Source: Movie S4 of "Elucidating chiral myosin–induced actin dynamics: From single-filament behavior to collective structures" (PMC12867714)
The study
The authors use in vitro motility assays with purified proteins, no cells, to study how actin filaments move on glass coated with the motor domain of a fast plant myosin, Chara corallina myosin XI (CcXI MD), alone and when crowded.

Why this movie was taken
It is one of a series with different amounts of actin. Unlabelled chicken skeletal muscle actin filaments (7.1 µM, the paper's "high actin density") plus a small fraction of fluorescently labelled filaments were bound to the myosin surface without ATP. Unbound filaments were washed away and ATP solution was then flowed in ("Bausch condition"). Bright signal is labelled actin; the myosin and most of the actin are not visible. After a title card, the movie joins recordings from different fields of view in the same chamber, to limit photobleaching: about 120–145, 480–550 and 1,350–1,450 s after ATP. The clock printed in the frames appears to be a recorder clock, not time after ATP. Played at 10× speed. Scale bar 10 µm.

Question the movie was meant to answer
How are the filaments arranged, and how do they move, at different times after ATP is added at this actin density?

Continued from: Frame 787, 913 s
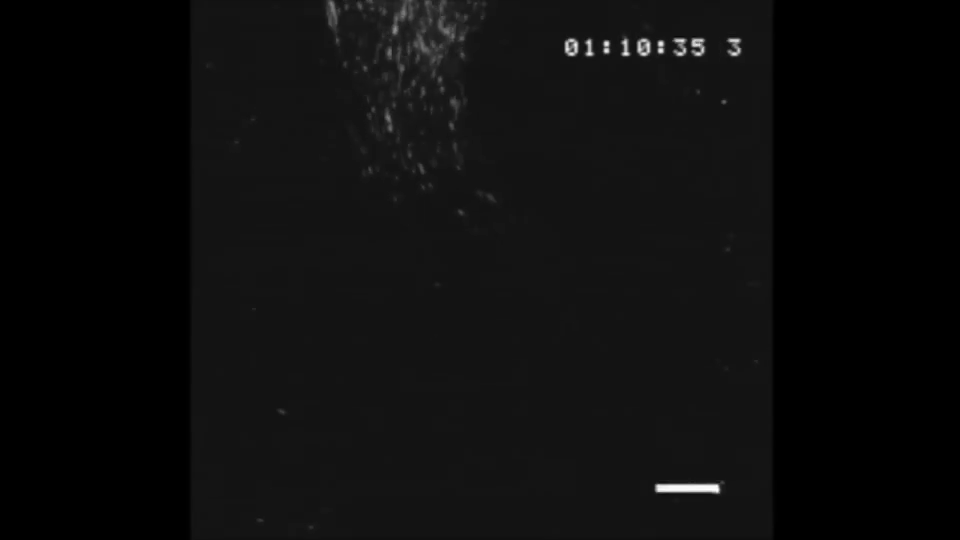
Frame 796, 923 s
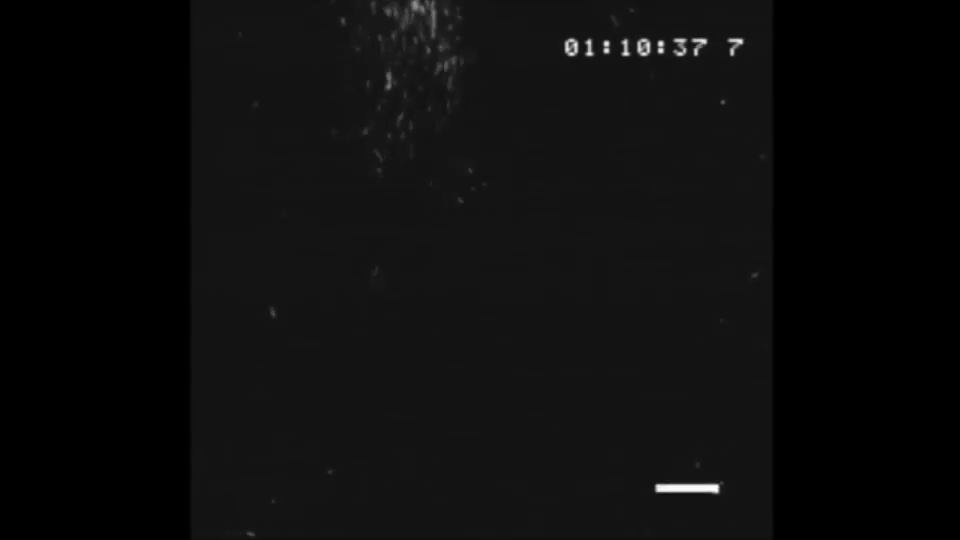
The last filaments of the stream keep gliding the same way, so the shared heading persists to the end of the view. Over about 2.4 s on the recorder clock, a small trailing group moves obliquely toward the main body while filaments inside the body move more steeply, at just under 3 µm/s, with little change in spacing. I can match none running against them.

The lowest part of the main body withdraws only about 4 µm, while individual filaments advance about 7 µm. Stragglers arriving from the bend probably refill it, so over such short times the edge can lag behind the filaments that form it.

Outside the stream, one stuck spot stays put, but most sparse labelled spots appear, shift or vanish between views. They may be loosely attached filaments drifting near the surface, or lone ones crossing ground with few neighbours. They are too few and too brief here to show how crowding changes gliding speed.

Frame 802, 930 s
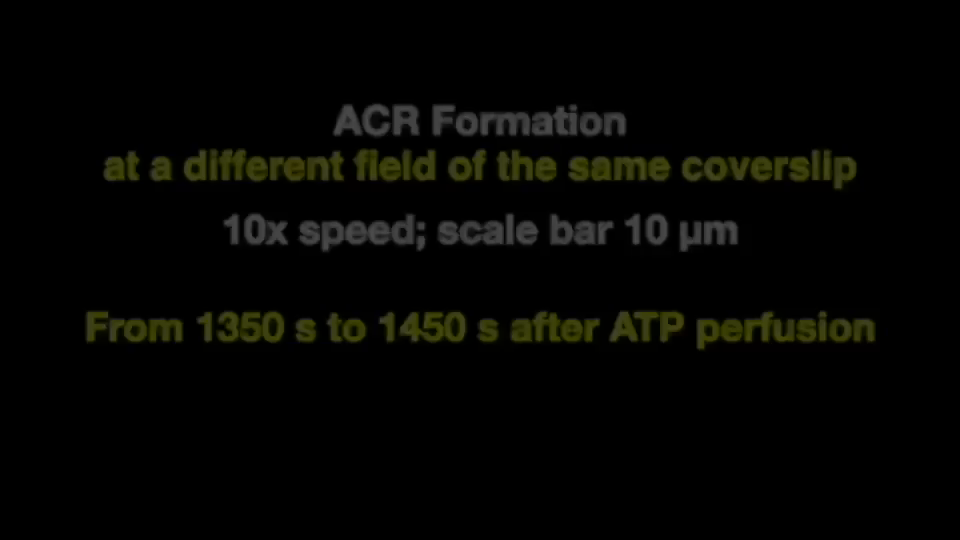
The actin's next reorganisation happens out of view. The last moment of the second recording should not be read as the stream dispersing: within 0.8 s on the recorder clock the packed tail disappears, whereas filaments gliding at about 3 µm/s would advance only 2 to 3 µm. The stuck spot vanishes as well, so the field probably shifted.

The card now names "ACR formation", still unexpanded, in another field 1,350 to 1,450 s after ATP. At just under 3 µm/s, filaments could glide more than 2 mm during the 800 s gap.

If ACRs are rings, polar order would be a useful precursor, because a one-way stream that keeps bending the same way can close on itself. The bends seen so far ran both ways, so closure probably needs a consistent turning bias. Single filaments do have one on this motor: in the study's sparse-filament recording (Movie S1), nearly all curve clockwise within a few µm. Its molecular cause is not shown, but actin's helical structure and the motors' stepping are candidates. Rings circulating clockwise would tie the two together.

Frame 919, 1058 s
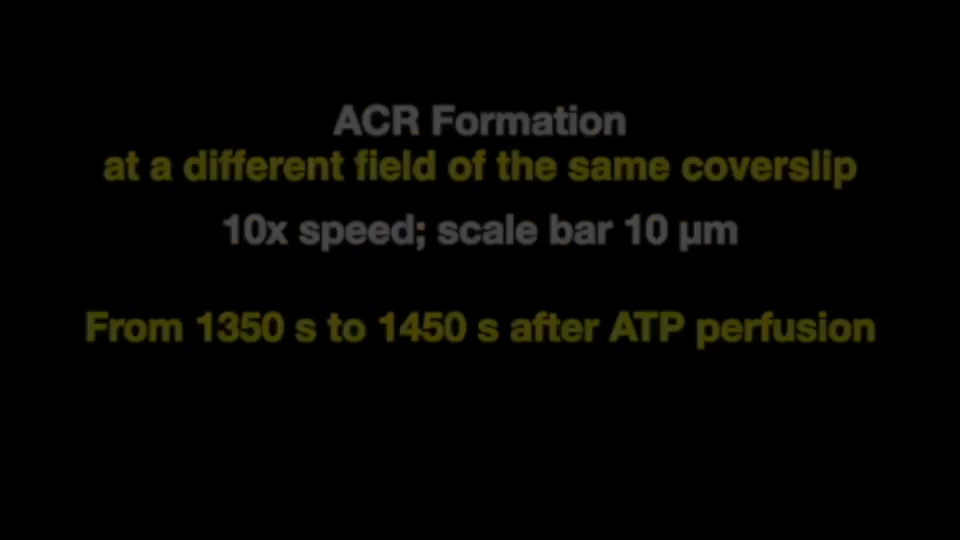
The actin layer is still unseen: only the caption for the third recording is shown, now fading out, so this interval adds no evidence about what an ACR is or how it forms. The recording about to begin should show filaments more than 22 minutes after ATP arrived.

If rings do appear, a turning bias is not their only possible origin. In other gliding assays, filaments caught at their leading end can spool into spirals, and crosslinkers such as fascin can lock gliding actin into rings; no crosslinker is mentioned here. Snag-made rings would probably surround fixed spots and turn either way, whereas rings made by biased turning should need no central anchor and should share one sense of circulation.

Ring size would help too. Actin resists bending over roughly 10 µm, so short filaments could follow a wide ring with little strain, while tight rings would need sustained force from the motors.

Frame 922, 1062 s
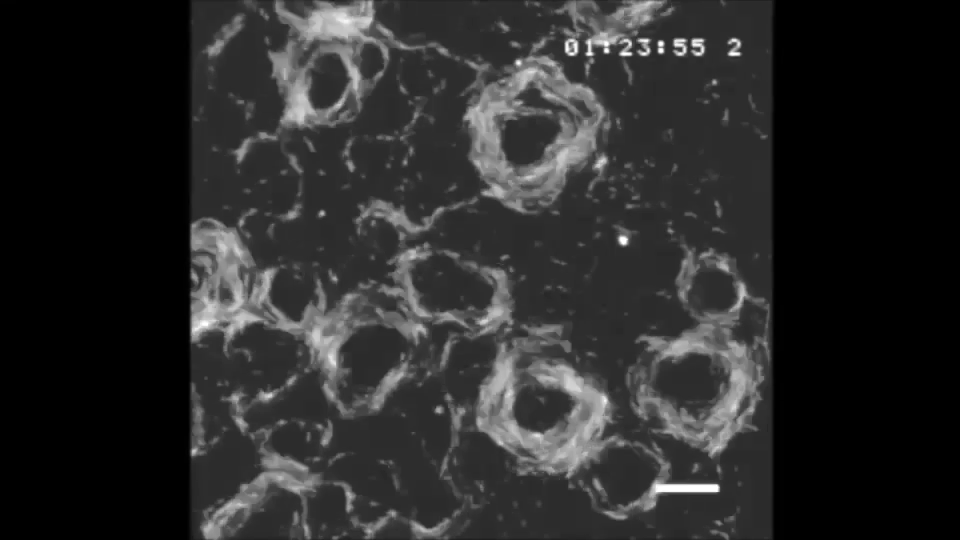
More than 22 minutes after ATP arrived, the actin has gathered into many separate rings, so "ACR" very probably does name a ring-like state. About ten complete or partial rings share a field roughly 100 µm wide, and labelled filaments in their walls lie along the circumference, as expected if gliding filaments keep steering one another around a closed path.

The walls range from thin strands to bands several µm thick, yet most holes are about 7 to 11 µm across. Turning tendency or actin stiffness may therefore set the inner size, while the amount of captured actin sets the thickness. The holes hold no obvious central snag, and the brightest isolated spots lie outside rings, which weakens the spooling idea, though unlabelled anchors would be invisible.

Curved strands join some rings and may be streams exchanging filaments between them. Dark areas hold few tracers, suggesting that the rings have collected much of the actin. One view shows neither circulation nor its handedness, and the rings' origin was missed.

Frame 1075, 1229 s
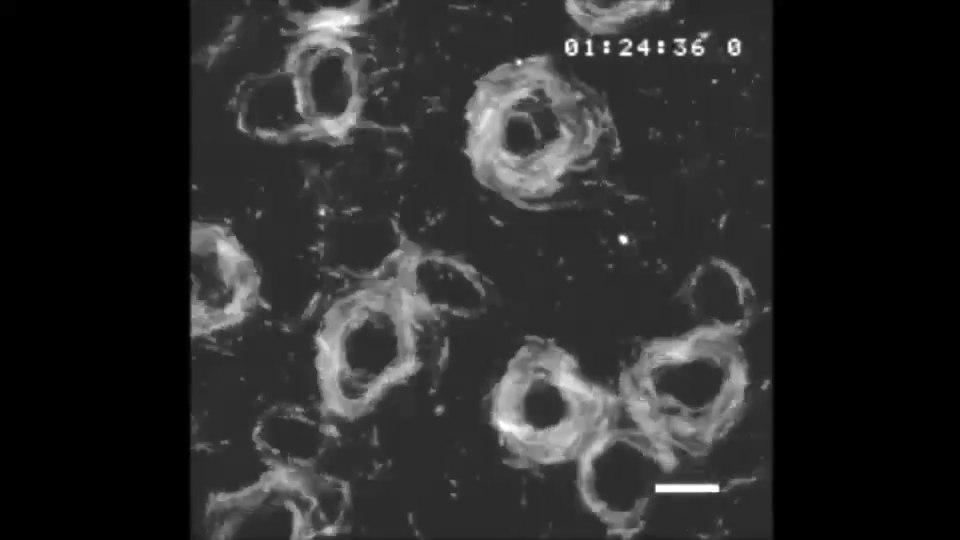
The rings all circulate clockwise, thick and thin alike, so one shared turning bias probably shapes them. Filaments in the walls glide at roughly 2.9 µm/s and would lap a thick ring in about 16 s; only a faint trace of reverse travel shows. Over about 41 s on the recorder clock, the ring centres shift by only a micrometre or so, so each ring is a self-renewing traffic pattern. A shared sense without central anchors fits biased turning better than snag-made spools, which should turn either way.

Thick walls seem to stabilise rings, probably because strays meet enough neighbours to be turned back. The thin ring on the far right breaks into arcs and then largely re-forms; another thin ring, on the left, disappears, while a new thin loop closes beside the upper-left ring. Most strands between rings also clear while the total labelled signal stays level, which favours capture over bleaching or escape.

In the central pair, the lower ring gains nearly half its labelled actin and becomes more evenly walled while its partner shrinks and thins. Filaments may be transferring through their dense junction, but no individual crossing is resolved.

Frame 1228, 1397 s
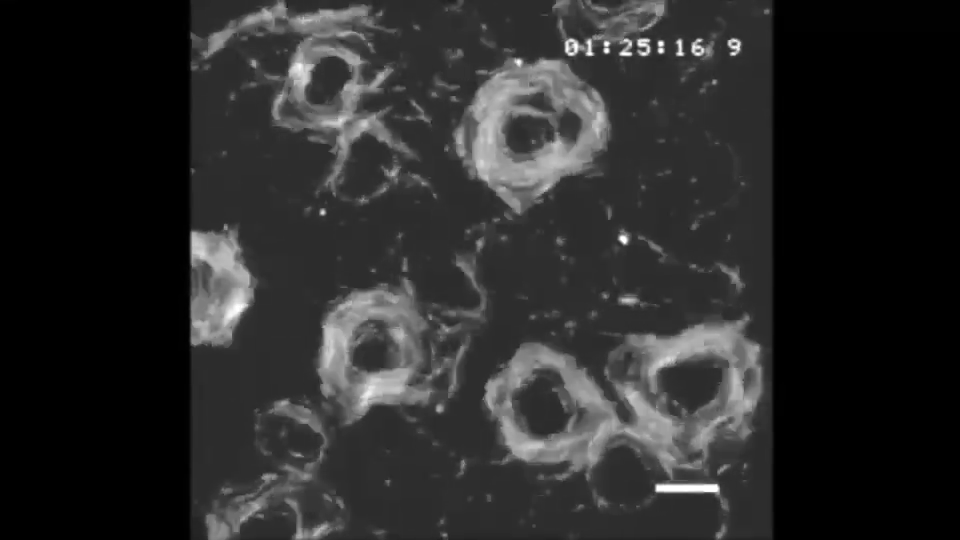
The rings keep turning clockwise in place, but actin is being redistributed among them. Over about 41 s on the recorder clock, the left of the two touching rings above the scale bar loses about a quarter of its labelled actin, its neighbour gains about a fifth, and the total signal of the field hardly changes. In the central pair, the partner opens and nearly vanishes while the larger ring becomes rounder and its hole narrows to about 7 µm. Both pairs fit filament transfer, though each ring may also exchange actin with passing strands.

Because touching rings turn the same way, their facing walls run in opposite directions. Filaments crossing straight over would meet oncoming traffic, so they probably change rings along strands that leave and join at a tangent.

Thin rings form and fail around the thick ones, so a crowded wall seems to help hold filaments. The thin ring at the far right opens into arcs, and the loop left of the upper-left ring is lost. A lower-left thin ring disappears, then re-forms at the same site. Below the upper-left ring, scattered arcs close into a new loop, which soon frays. A stuck spot briefly touches this loop and then lies outside it, so lasting anchorage seems unnecessary.

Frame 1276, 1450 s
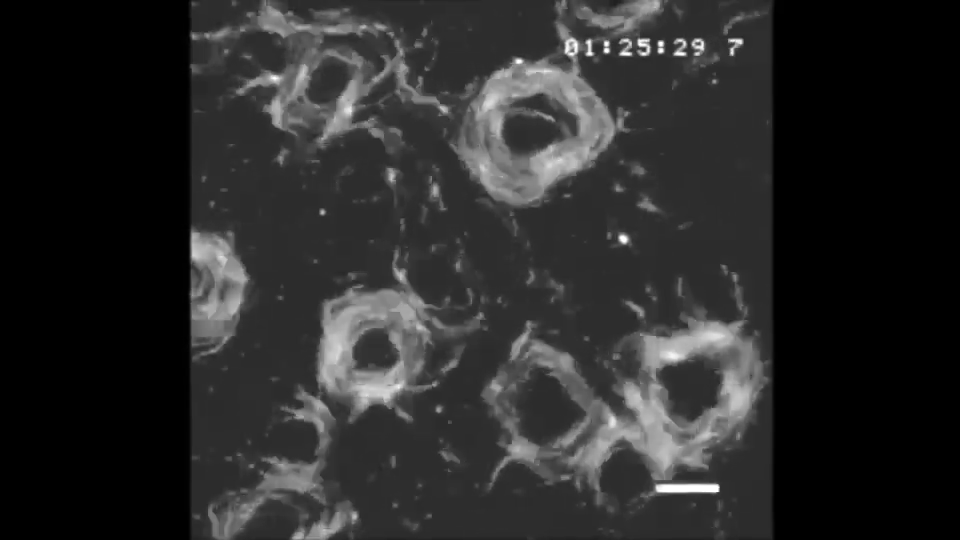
The rings still hold their sites and turn clockwise, but they can lose actin, so a thick wall slows dispersal without preventing it. Over about 13 s on the recorder clock, the left member of the two touching rings above the scale bar loses more than a quarter of its labelled actin, while its neighbour gains about a tenth. The left ring has been fading and its neighbour growing for over half a minute, so this is a sustained drain. The field's total signal barely falls, which speaks against bleaching. Filaments probably leave the left ring faster than they return, some of them joining the neighbour, though escape along strands is possible. The upper-left ring also frays as strands spread beside it.

As the left ring thins, its hole widens from about 9 to 11.5 µm while its outer border hardly moves. Even the thick, solitary ring at the upper right opens its hole from about 7 to 9 µm. This weakens my idea that stiffness or turning fixes the inner size and captured actin sets only the thickness.

Above the central ring, filaments curl into a partial loop, then separate; the lower-left thin ring opens again. Small groups evidently turn readily but rarely hold the path. The shared clockwise sense supports biased turning, though its molecular cause is not shown.

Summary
Surface-held myosin XI motor domains use ATP to drive actin filaments pointed end first; crowded filaments probably steer one another through collisions, so order arises without a cell. About 120–145 s after ATP, filaments shared one oblique axis and glided both ways along it at roughly 2.2 µm/s, with one heading already dominant in about four-fifths of local patches. Loading or flow may have set the axis.

At 480–550 s, in another field, filaments formed a dense, curving stream beside a nearly tracer-free area. Throughout it they glided one way at 2.4 to 3 µm/s. Its course shifted within seconds, then its tail passed and left the field empty, like a swarm.

At 1,350–1,450 s, in a third field, actin had gathered into separate rings that all circulated clockwise as recorded, at roughly 2.9 µm/s. Thick rings held their sites for about 95 s; thin ones opened, vanished or re-formed. One thick ring lost nearly half its labelled actin while the ring touching it grew. The transitions between states fell in unseen gaps between fields.

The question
The movie answers most of it. Arrangement goes from a common axis (383–485 s movie labels) to a curving stream (620–923 s) to rings (1062–1450 s). Motion goes from two-way but already biased, to one-way, to clockwise circulation, and filament speed changes little. What is missing is the conversion: each state comes from one different field, so age and place are confounded, and no patch was seen changing state.

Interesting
1. Rings turn the way single filaments turn. In the study's sparse-filament movie (S1), nearly all filaments curve clockwise within a few µm, and every ring I could read here is clockwise, thin ones included. I am confident of the match; that single-filament turning causes it is likely but not shown. A motor that moves actin straight should give streams without rings.

2. The early state is not evenly nematic. In the persistent nematic movie of the series (S6) the two headings are nearly balanced, while here one clearly outweighs the other, so the field may have been on its way to polar order, or was loaded with a bias. The bias held steady for 25 s. Following one field from 2 to 8 minutes would decide.

3. Touching rings appear to compete for actin. In two pairs one ring faded as the other grew, while total signal stayed level, which argues against bleaching. Facing walls run in opposite directions, and the study's Movie S13 caption reports that a filament meeting a ring head-on was repelled, so transfer probably uses tangential strands. I am unsure, since strands also exchange actin with the surroundings. Photoactivating one ring would show where its filaments go.

4. Crowding costs little speed. Sparse filaments in S1 glide at about 3.4 µm/s, and published work gives 4.7 µm/s for this motor domain against 16 µm/s for a full-length chimera (PMC8872768), so the gap from living Chara probably comes mostly from the construct. Separate chambers make this comparison approximate.

